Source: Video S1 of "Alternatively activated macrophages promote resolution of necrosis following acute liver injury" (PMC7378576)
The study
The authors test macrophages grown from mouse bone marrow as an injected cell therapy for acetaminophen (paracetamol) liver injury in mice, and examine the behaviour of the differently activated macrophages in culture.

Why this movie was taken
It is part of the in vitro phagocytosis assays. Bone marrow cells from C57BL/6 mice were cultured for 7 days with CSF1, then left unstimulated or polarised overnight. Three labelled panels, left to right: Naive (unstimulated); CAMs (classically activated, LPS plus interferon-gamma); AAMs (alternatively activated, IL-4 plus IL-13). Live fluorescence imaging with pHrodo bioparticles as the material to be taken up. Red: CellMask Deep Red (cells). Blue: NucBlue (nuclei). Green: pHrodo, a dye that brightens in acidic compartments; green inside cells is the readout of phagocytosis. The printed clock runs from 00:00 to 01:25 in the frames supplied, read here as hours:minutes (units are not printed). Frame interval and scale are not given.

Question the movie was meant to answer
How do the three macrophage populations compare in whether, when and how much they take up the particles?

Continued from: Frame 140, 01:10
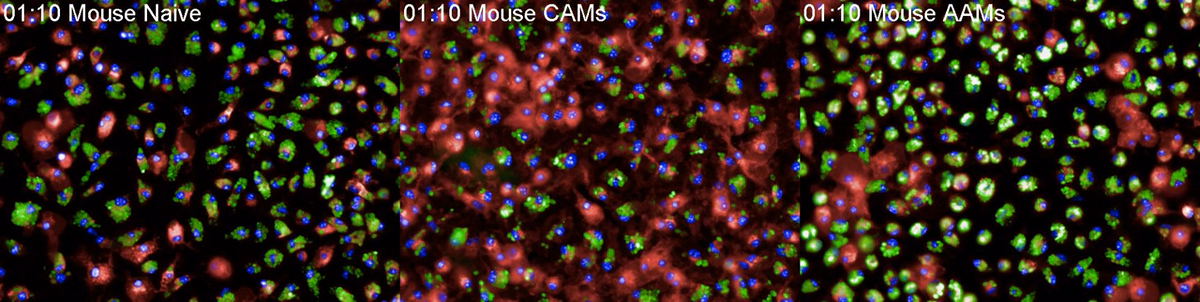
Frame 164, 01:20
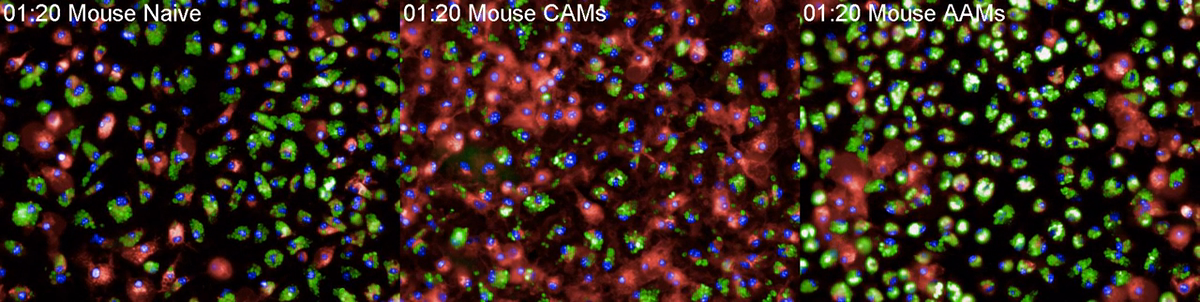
AAMs keep acidifying cargo, and another one probably dies by lysis. Below the large ballooned group, an AAM still holds a pHrodo-positive lobe beside a strongly stained nucleus at 01:15. By 01:20 that signal has gone, the nucleus is paler and smoother, and a thin CellMask-positive sheet has spread around it. This repeats the earlier pattern of membrane failure with loss of phagosomal pH, within one five-minute step.

The ragged AAM keeps its smooth balloon, now more strongly CellMask-positive, without regaining pHrodo. That persistence fits an irreversibly damaged cell better than transient blebbing or ruffling. The loaded AAM between the failures still survives, so damage remains selective.

One living AAM keeps a pHrodo-filled arm against a compact neighbour, perhaps while crawling or probing it, with no evidence of transfer.

Loading is slowing everywhere: over these ten minutes signal per cell rises by about 11% in AAMs, 15% in naive cells and 20% in CAMs, so the ranking holds while the gaps narrow. Only about 1% of the AAM pHrodo area sits at the display ceiling, so clipping does not explain most of the slowing. Fewer free particles, full phagosomes or fully acidified cargo could.

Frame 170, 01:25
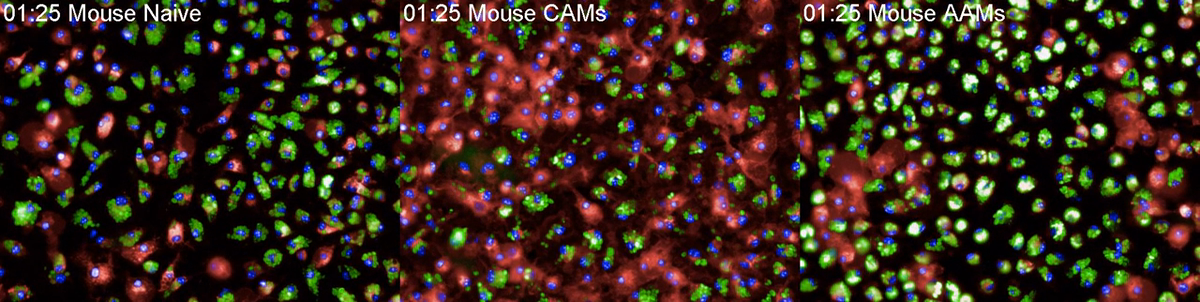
One CAM has probably begun to fail, as other CAMs, naive cells and AAMs did earlier, but this one carries cargo. At 01:20 this elongated cell, below the persistent haze, held a chain of bright pHrodo puncta along one arm. By 01:25 the chain has faded, with local pHrodo down by a little over a quarter, CellMask has strengthened and spread along the whole body, and the nucleus looks paler and smoother. Cargo in a touching neighbour stays bright, so general defocus or bleaching is unlikely. Leaking membranes, letting CellMask reach internal membranes and phagosomal pH rise, best explain all three changes, and the remaining puncta suggest an incomplete collapse. The same cell broadened briefly at 01:05 and recovered, so this change too might prove reversible.

Spread, dark CAMs are therefore not simply weak phagocytes. Several seen to turn broad were compact and dark just before, so they had little cargo to lose, but this cell shows that a CAM can acidify cargo and then lose signal. pHrodo can understate CAM uptake too.

Elsewhere change is small: CAM signal per cell rises by about 7%, naive by 4%, and AAM signal is flat. AAMs still carry the most signal, naive cells less, and CAMs the least, though compact CAMs are now clearly phagocytic.

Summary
Macrophages bind particles, enclose them in phagosomes and acidify these by proton pumping, so pHrodo reports uptake and acidification together. At 00:00 almost no cell held acidified cargo. Probable first puncta appeared in naive cells at 00:10. By 00:15 scattered naive cells and AAMs were positive, while CAMs showed mainly haze that followed no cell. AAMs led from 00:20; at 00:25 about 60% carried a clear pHrodo area, against 29% of naive cells. A few compact CAMs had spots from 00:20, and CAM signal rose clearly from 00:30 to 00:35, while spread CAMs stayed dark. Most brightening stayed within cells, but a small pHrodo-positive body between naive cells also brightened more than tenfold from 00:25 to 01:25, so not every bright object is proven cargo. From 00:20, single cells in all three populations turned broad and CellMask-bright within five-minute steps, and loaded ones lost their pHrodo, probably through lytic death. By 01:25 surviving AAMs were intensely bright, naive cells well loaded, and CAMs split between loaded compact cells and dark broad ones.

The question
The movie answers this largely. All three populations acidify particles. AAMs show the most and brightest signal, naive cells less, and CAMs the least and latest. Naive cells and AAMs start almost together (00:10 to 00:15); CAMs reach the clear-positive share that naive cells had at 00:25 only at about 00:40 to 00:45. The AAM lead is largest early and then narrows: signal per cell is about 2.1 times naive and 5.3 times CAM at 00:25, but 1.3 and 2.3 times at 01:25. CAMs are delayed and uneven rather than inactive, with just over half clearly positive at the end. The companion movie of human cells shows the same order with a later onset. "How much" is less certain: pHrodo cannot separate uptake from acidification, and failing cells lose signal. Clipping is minor, at about 1% of the AAM pHrodo area. This is one field per condition, without an uptake-blocked control or evidence of equal particle supply, display scaling and cell viability.

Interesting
1. Cells balloon in all three populations: at least ten AAMs, about six naive cells and four CAMs, plus one partial CAM case. Loaded AAMs and naive cells lose pHrodo in the same step, whereas the four CAMs had no visible cargo, so acidified cargo cannot be the only cause; light damage, dye toxicity or LPS priming are guesses. One swollen AAM became compact again by 01:00, so swelling alone is not death. Test with a membrane-impermeant DNA dye, unilluminated and particle-free controls, and inhibitors of lytic death.

2. CAMs divide into compact, loaded cells and broad, dark ones, many with smooth nuclei. At least four broad cells arose abruptly from compact, dark CAMs (00:20 to 00:55), so failing health explains some of the split; different activation or slow acidification may explain the rest. Test with particles carrying an additional pH-insensitive dye, plus iNOS and viability staining.

3. At 01:25 heavily loaded survivors show weak CellMask, while dark cells in all three populations show it strongly. Much of the contrast in failing cells comes from their sudden CellMask gain. In loaded cells, cargo may displace cytoplasm or phagosome formation may consume labelled membrane, but merged-channel display or spectral interference could contribute. Test with separate channels, single-dye controls and a genetically encoded membrane marker.

